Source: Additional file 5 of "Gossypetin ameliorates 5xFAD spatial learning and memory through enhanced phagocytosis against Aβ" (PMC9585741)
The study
The authors test gossypetin, a plant flavonoid, in 5xFAD mice (an Alzheimer's disease model) and in cultured microglia, and ask whether it affects how microglia handle amyloid-β (Aβ).

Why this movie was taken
It is the gossypetin-treated half of a live-imaging pair; Additional file 4 is the DMSO control. Cells of the mouse microglial line BV2, in a confocal dish, were pretreated with gossypetin (25 µM, 24 h). The medium was then replaced with medium containing recombinant Aβ carrying a green 488 tag (250 nM, preincubated 24 h), and imaging followed. Green is 488-Aβ; the authors state that it fluoresces only when accumulated inside a cell. No other stain is mentioned for the live imaging. Panels are not labelled; they appear to be green fluorescence (top left), transmitted light (top right) and the two merged (bottom left); bottom right is empty. Confocal microscope, one image every 2 min for 1 h (31 frames); no clock is printed. Scale bar 100 µm.

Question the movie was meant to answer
How does the 488-Aβ signal in gossypetin-pretreated BV2 cells behave over the hour, in amount, timing and location?

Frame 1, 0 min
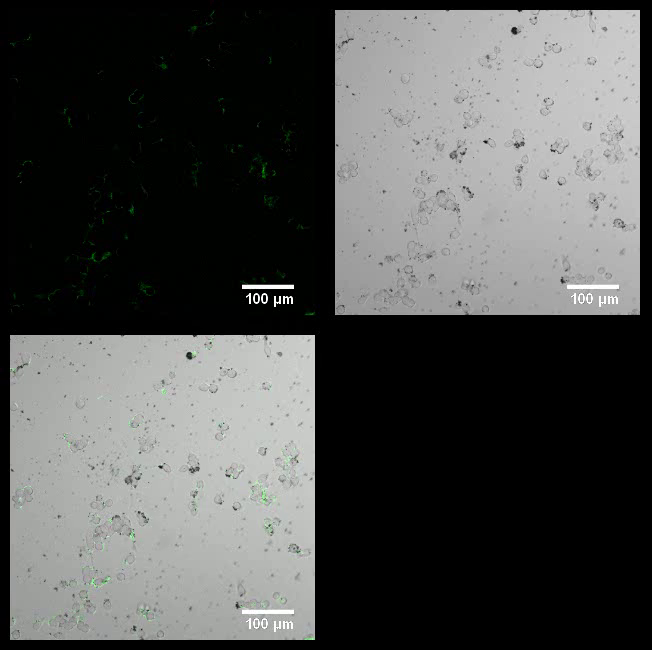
BV2 microglia are phagocytes, and here they meet Aβ that has probably assembled into oligomers or fibrils during its 24 h preincubation. In other microglial work, Aβ binds surface receptors such as CD36, scavenger receptor A and TREM2, the last binding oligomers far better than monomer (PMC5870375). Actin-driven membrane then engulfs larger aggregates, smaller species enter by endocytosis, and both travel in vesicles toward acidic lysosomes. The experiment asks how much 488-Aβ gossypetin-primed cells gather, how fast, and where. The drug had 24 h to act beforehand, so it could have altered receptor levels or the engulfment machinery before Aβ arrived.

At the first frame the cells already hold some 488-Aβ, but unevenly. Most are rounded, singly or in small clusters, and many are nearly dark. The signal lies mainly in thin arcs that follow cell margins and contacts between clustered cells, with a few brighter patches, rather than filling cell bodies. That pattern fits Aβ bound at or just under the plasma membrane, an early stage of uptake. Although the authors take fluorescence to mean intracellular Aβ, without a membrane or lysosome marker these rims cannot be assigned to the inside. Binding evidently began before this frame, so it is not a zero-Aβ baseline. The DMSO-treated cells are rounded too, so the shape is probably not a drug effect. Dark granules on many cells and on bare dish are nearly absent in that control; they could be drug precipitate, debris or stressed cells.

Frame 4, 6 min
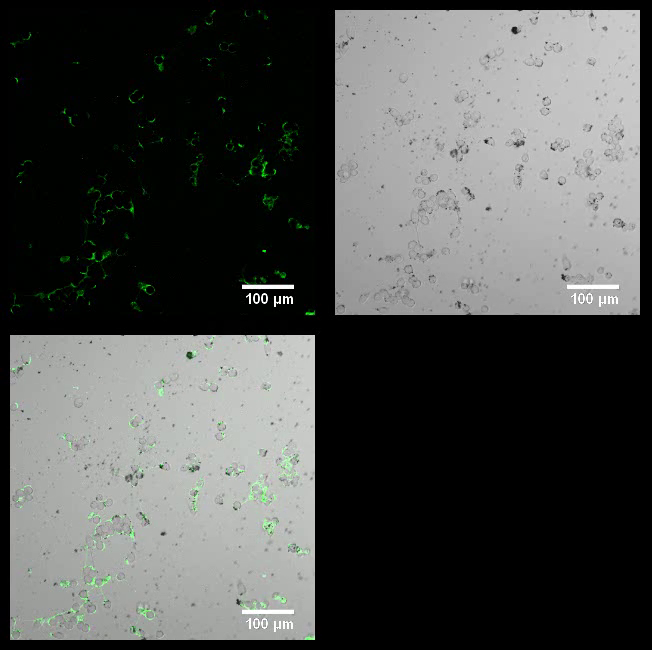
The BV2 cells are gathering 488-Aβ quickly, and mostly at their surfaces. Over these six minutes the arcs present at the start brighten at each step and lengthen into near-complete rings around some cells, while previously dark cells gain rims. The cells barely move, so the gain comes from more Aβ per cell rather than cells crowding together. Thin processes linking neighbours in the chain-like group also become outlined, as expected if Aβ binds wherever membrane is exposed.

A rise within minutes that keeps the membrane pattern probably reflects Aβ diffusing to the cells and binding receptors or lipids faster than they internalise it. Most interiors stay dark, with no clear inward-moving vesicles. A few cells look filled, which could mean uptake, leaky membranes or an optical section grazing the surface. A small focus shift could add to the brightening. At 6 min a bright speck appears away from any obvious cell, possibly a free aggregate, so fluorescence alone may not prove internalisation.

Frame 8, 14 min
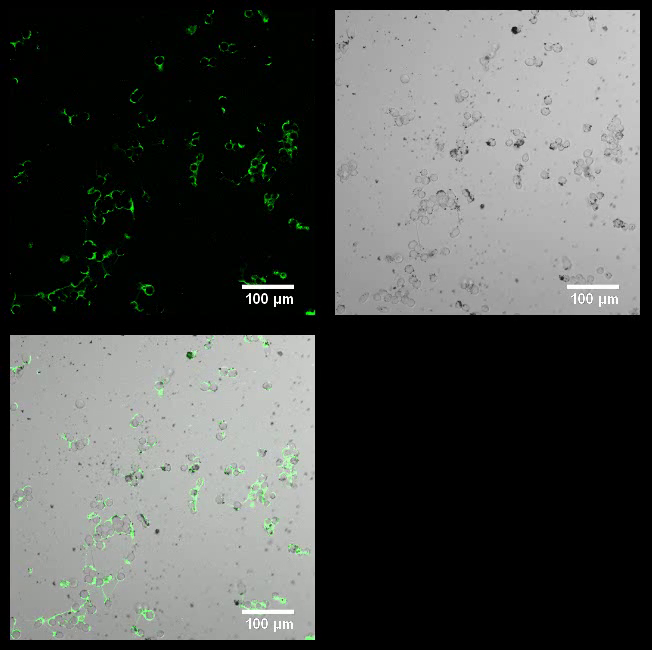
The BV2 cells keep loading Aβ at their margins, more gradually than a sudden burst of engulfment would: the signal grows by about half between 6 and 14 min, at roughly half the earlier rate. Existing arcs brighten and sharpen, and several cells in the right-hand clusters and the short chain resolve into dark-centred rings. Some faintly marked cells also gain rims, though others stay almost dark. This uneven loading may reflect differences in receptor level, exposed membrane or cell health.

Most interiors remain dark, with no visible stream of puncta moving inward. Binding therefore probably still outpaces internalisation, although endosomes just under the membrane would be too small to separate from the rim here. Some patches that looked filled now appear as rings, so part of that filling was probably a grazing optical section or slight cell movement rather than uptake.

Labelled material also lies away from cells. The isolated speck seen at 6 min dims but still appears intermittently near the same place, as a loosely held aggregate bobbing through the optical section might. Another fragment drifts steadily toward the left edge, about 80 µm in these 8 min, probably carried by the medium. Gossypetin's contribution cannot be judged without the control.

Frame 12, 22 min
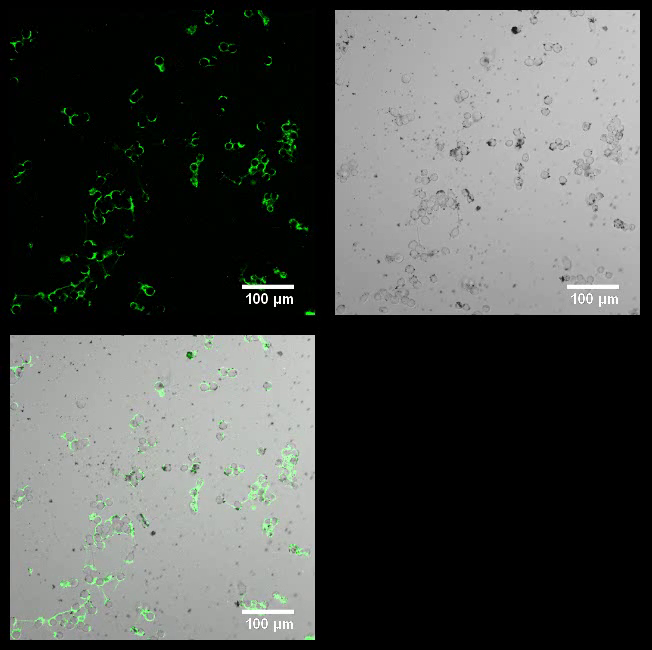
The BV2 cells go on adding Aβ at their margins at a pace only a little below that of the previous interval: the total signal rises by almost a third from 14 to 22 min, and most outlined cells brighten. The same nearly stationary cells keep the same arcs, now stronger, and a few close further into rings, in the right-hand clusters and in a pair at the lower edge, while poorly labelled cells mostly stay that way. Loading has clearly slowed since the first six minutes but has not stopped. Binding sites are therefore probably not yet full, and any uptake is not yet balancing arrival. A falling supply of Aβ could contribute to the slowing; these frames cannot tell.

Fine processes between separated cells also show more clearly, including a faint strand running down from the central cluster. They probably collect Aβ along their exposed membrane, with less signal per length because they are so thin, though slight focus drift could help reveal them. Cell interiors remain largely dark, so there is still no visible delivery to deep endosomes or lysosomes.

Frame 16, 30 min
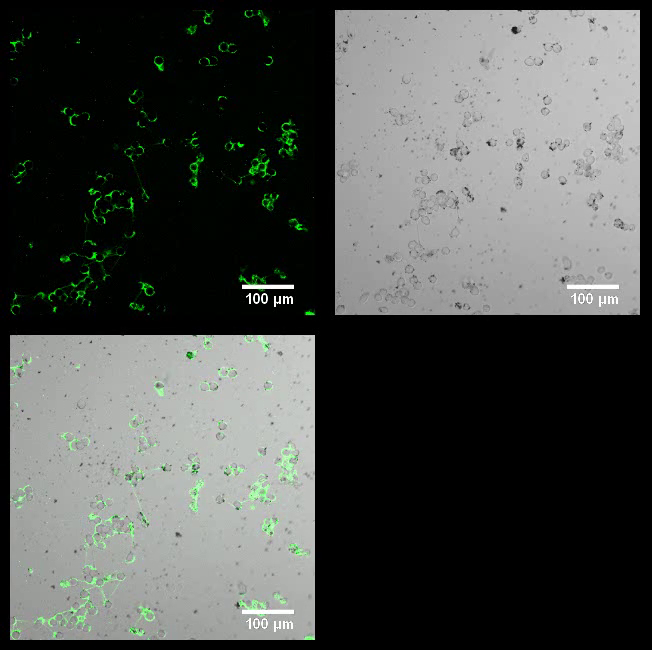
The BV2 cells are still loading Aβ at their margins, with no plateau yet: from 22 to 30 min the total rises by nearly a fifth, mainly because existing rims brighten, including on cells that had only partial arcs. Interiors stay mostly dark. Rims that keep strengthening mean Aβ reaches the membrane faster than it leaves, whether it is merely bound or held in shallow vesicles, and no inward-moving vesicles are visible.

The thin processes also gain label. The strand running down from the central cluster becomes a continuous, straight line to a small cell by 28 to 30 min, and another toward a cell on its right also shows better. The strand at the lower left dims slightly, so Aβ loading alone does not explain every change; small shifts of these fibres or of focus probably contribute. Their straightness suggests tension. In other work microglia pass aggregates through tunnelling nanotubes, though far less readily for Aβ than for α-synuclein (PMC8527836). No cargo is seen travelling here, and these could equally be retraction fibres coated with Aβ.

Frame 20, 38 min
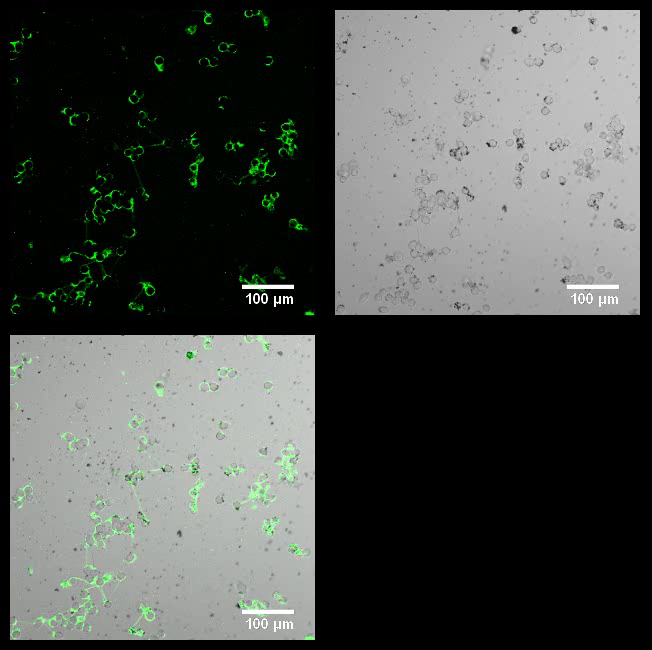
Aβ loading of the BV2 cells slows clearly but continues: from 30 to 38 min the total rises by less than a tenth, about half the previous pace, as rims on the same stationary cells brighten a little further. Centres stay mostly dark and no vesicles can be followed inward. Slowing while rims keep gaining fits binding sites beginning to fill, or uptake and release beginning to balance arrival. If uptake were draining the membrane without replacement, the rims should dim, and they do not.

The strands change more. The one running sideways from the central cluster goes from barely visible to a bright bridge to its small neighbour. A fainter, straight one appears from 32 to 34 min between an upper cell group and that same small cell, and the vertical link at the left of the large ring-like group sharpens while the one on its right dims. The cells at their ends barely move, so these are probably existing fibres collecting Aβ or shifting into focus rather than new outgrowth; no cargo is seen moving along them.

Away from the cells, a labelled speck drifts steadily sideways, nearly 90 µm in 8 min, opposite to the fragment followed earlier. Passive transport in shifting medium explains that better than a migrating cell. It is probably a free Aβ aggregate or labelled cell fragment, further evidence that 488-Aβ fluorescence need not be intracellular.

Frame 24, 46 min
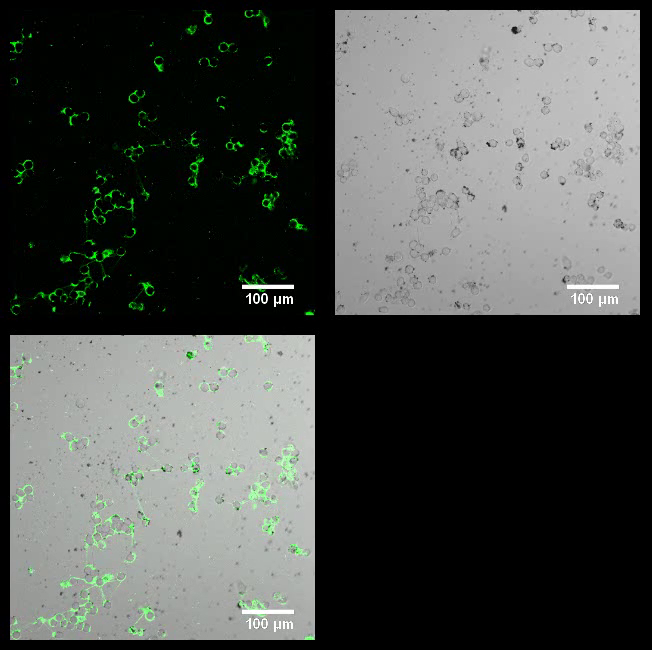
The BV2 cells make their last clear gain in marginal Aβ: from 38 to 46 min the total again rises by less than a tenth, the increments shrink toward 46 min, and most centres stay dark. After more than 45 min of imaging there is still no visible build-up in deep endosomes or lysosomes, although vesicles finer than about 2 µm would blur into the rim. That absence need not mean a block: in other work, acid-sensing Aβ gave some signal in BV2 cells by 1 h but peaked only after 16 to 20 h at a higher dose (PMC8372545).

The thin strands do not all follow the cells. The long one below the central cluster strengthens to 40 to 42 min, then fades along its upper part by 46 min, and the process reaching out from a right-hand cluster looks spotty by 46 min. The sideways strand instead reaches its brightest and stays bright, and the strand between the lower-edge cells holds. The cells at the ends of the fading fibres do not spring apart, so there is no sign of snapping. A local change in fibre height explains opposite behaviour in neighbouring strands better than bleaching or a loss of Aβ everywhere. Beading remains possible, but no cargo is seen moving into a cell.

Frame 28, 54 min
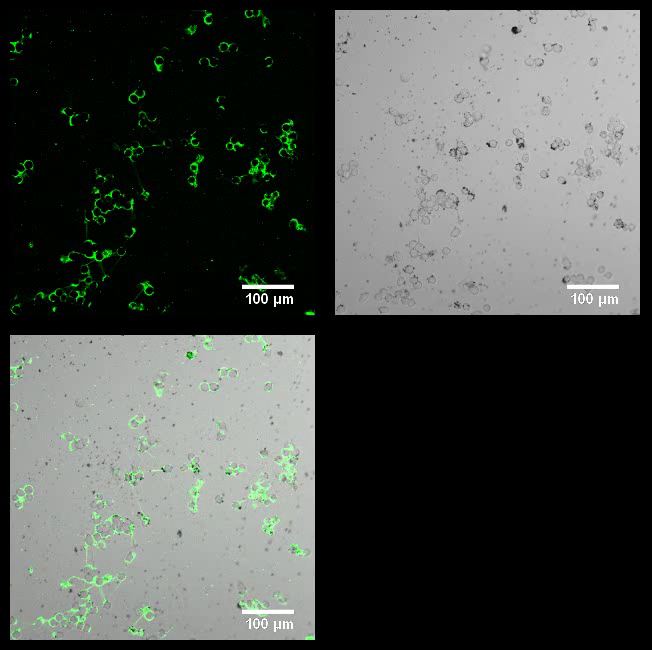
The BV2 cells have now reached a plateau: from 46 to 54 min total Aβ rises only a few per cent, the same stationary cells keep it along the same margins, and their centres stay mostly dark with no vesicles followed inward. Binding sites may be full, or arrival may be matched by uptake and release. Tiny free specks have become more numerous between the cells, so labelled material has not simply disappeared from the medium, though soluble Aβ could still be falling. The persistence of both well-labelled and poorly labelled cells suggests lasting differences in binding capacity or cell condition, rather than a short delay before every cell loads equally.

The strand below the central cluster partly recovers from 48 min, which argues against breakage and favours an intact fibre moving slightly in and out of the optical section. The vertical link at the left of the large ring-like group keeps gaining, about doubling its signal, so some fibres still collect Aβ or come into focus after cell rims have levelled off. The strand between the lower-edge cells stays visible. The process from the right-hand cluster is briefly continuous again at about 50 min, outlining a small rounded cell at its bend, before its outer part fades. No cargo visibly travels along any strand.

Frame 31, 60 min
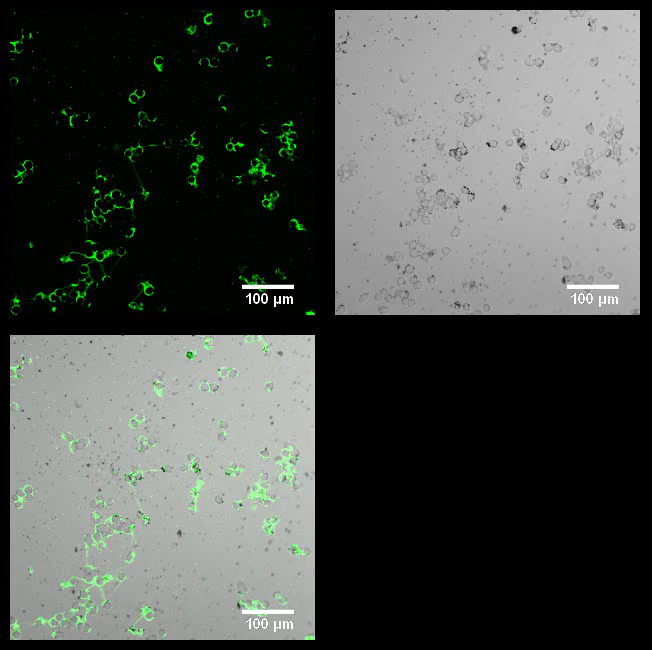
The BV2 cells end the hour on their Aβ plateau: from 54 to 60 min the total changes by only about 1%, rims stay on the same cells, most centres stay dark, and no vesicles are seen moving inward. In one upper cell pair the upper cell's crescent weakens while the lower cell's strengthens, probably because loosely attached cells tilt or turn rather than because Aβ passes between them. A patch also appears beside a cell at the lower-left edge in the last frame, too late to tell binding from a drifting fragment.

The strand below the central cluster is again a continuous line by 56 to 60 min, favouring an intact fibre moving through focus, while the outer part of the process from the right-hand cluster is reduced to scattered spots.

Over the hour, 488-Aβ rose fastest in the first minutes, kept rising at a falling rate for about three quarters of an hour, and then levelled off, mainly at cell margins and thin processes. That fits lasting surface binding or shallow uptake; visible clearance into deep lysosomes is lacking. Gossypetin's effect still requires comparison with the DMSO control.

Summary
BV2 microglia normally capture Aβ at surface receptors, then pull it into vesicles bound for lysosomes. Here, gossypetin-pretreated cells clearly showed only the capture end of that route. At 0 min the cells carried faint 488-Aβ arcs, about a tenth of the final signal, so binding had already begun. By 6 min the signal was more than three times stronger and previously dark cells gained rims; by 14 min many rounded cells and clusters were outlined. Loading then continued at a falling rate, reaching about 55% of the final signal at 14 min, 70% at 22 min, 83% at 30 min and 97% at 46 min, before a plateau to 60 min. The cells hardly moved and the transmitted-light image stayed equally sharp, so the gain was probably more Aβ per cell rather than crowding or a large focus shift. Most interiors stayed dark, and no vesicles could be followed inward. Thin strands between cells also became labelled; some kept gaining while others faded and returned, probably by moving through focus. The late plateau may reflect filled binding sites, falling soluble Aβ, or binding balanced by uptake and release; the movie cannot separate these.

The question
The movie answers this partly. Amount and timing are clear: 488-Aβ rises about tenfold, fastest in the first 6 min, passes half its final level between 12 and 14 min, and levels off only from about 46 min. Location is clear only at cell scale: Aβ lies at margins, some cell contacts and thin strands, while most centres stay dark. A few filled-looking cells could be uptake, leaky membranes or grazing sections. Whether the rims are bound Aβ or shallow vesicles is unresolved, because detail finer than about 2 µm is lost, and so is lysosomal delivery. The rim pattern and labelled fragments drifting 80 to 90 µm (6–14 and 30–38 min) caution against reading all fluorescence as intracellular. The DMSO companion shows the same marginal crescents, with about half as much signal in the field at 60 min, loaded more slowly and still rising. That fits more or faster Aβ gathering after gossypetin, but it is one field each, not matched for cell number, start of exposure or transmitted-light setting, so the movies alone do not establish a drug effect on uptake.

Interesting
1. Many cells keep partial crescents rather than full rings through 60 min, and so do DMSO cells, so this is not peculiar to gossypetin. Receptors or exposed membrane may be polarised, or neighbours and tilt may hide part of the margin. The pattern is clear; the cause is uncertain. Z-stacks with a membrane dye and CD36 or TREM2 staining would test this.

2. Some cells stay almost unlabelled all hour, including an isolated cell at the upper left, while others load within minutes. They may have few receptors, be unhealthy or lie outside the optical section. I am confident of the difference, not its cause. A live viability dye plus receptor staining, matched to Aβ signal per cell, would help.

3. Straight strands join separated cells and carry Aβ; some are also visible in transmitted light, so they are probably real fibres. One brightened sharply between 30 and 44 min and another kept gaining to about 56 min, when cell rims had levelled off. They could be tunnelling nanotubes or retraction fibres. No cargo movement was seen, so transfer is speculative; in other work microglia exchanged much less Aβ than α-synuclein (PMC8527836). Actin and membrane labels, faster z-stacks, and coculture of Aβ-loaded with differently labelled unloaded cells would test it.

4. Dark granules dot the cells and bare dish here but are nearly absent in the DMSO field. They could be drug precipitate or debris, and might themselves affect the cells. Imaging gossypetin in medium without cells would show whether it precipitates.

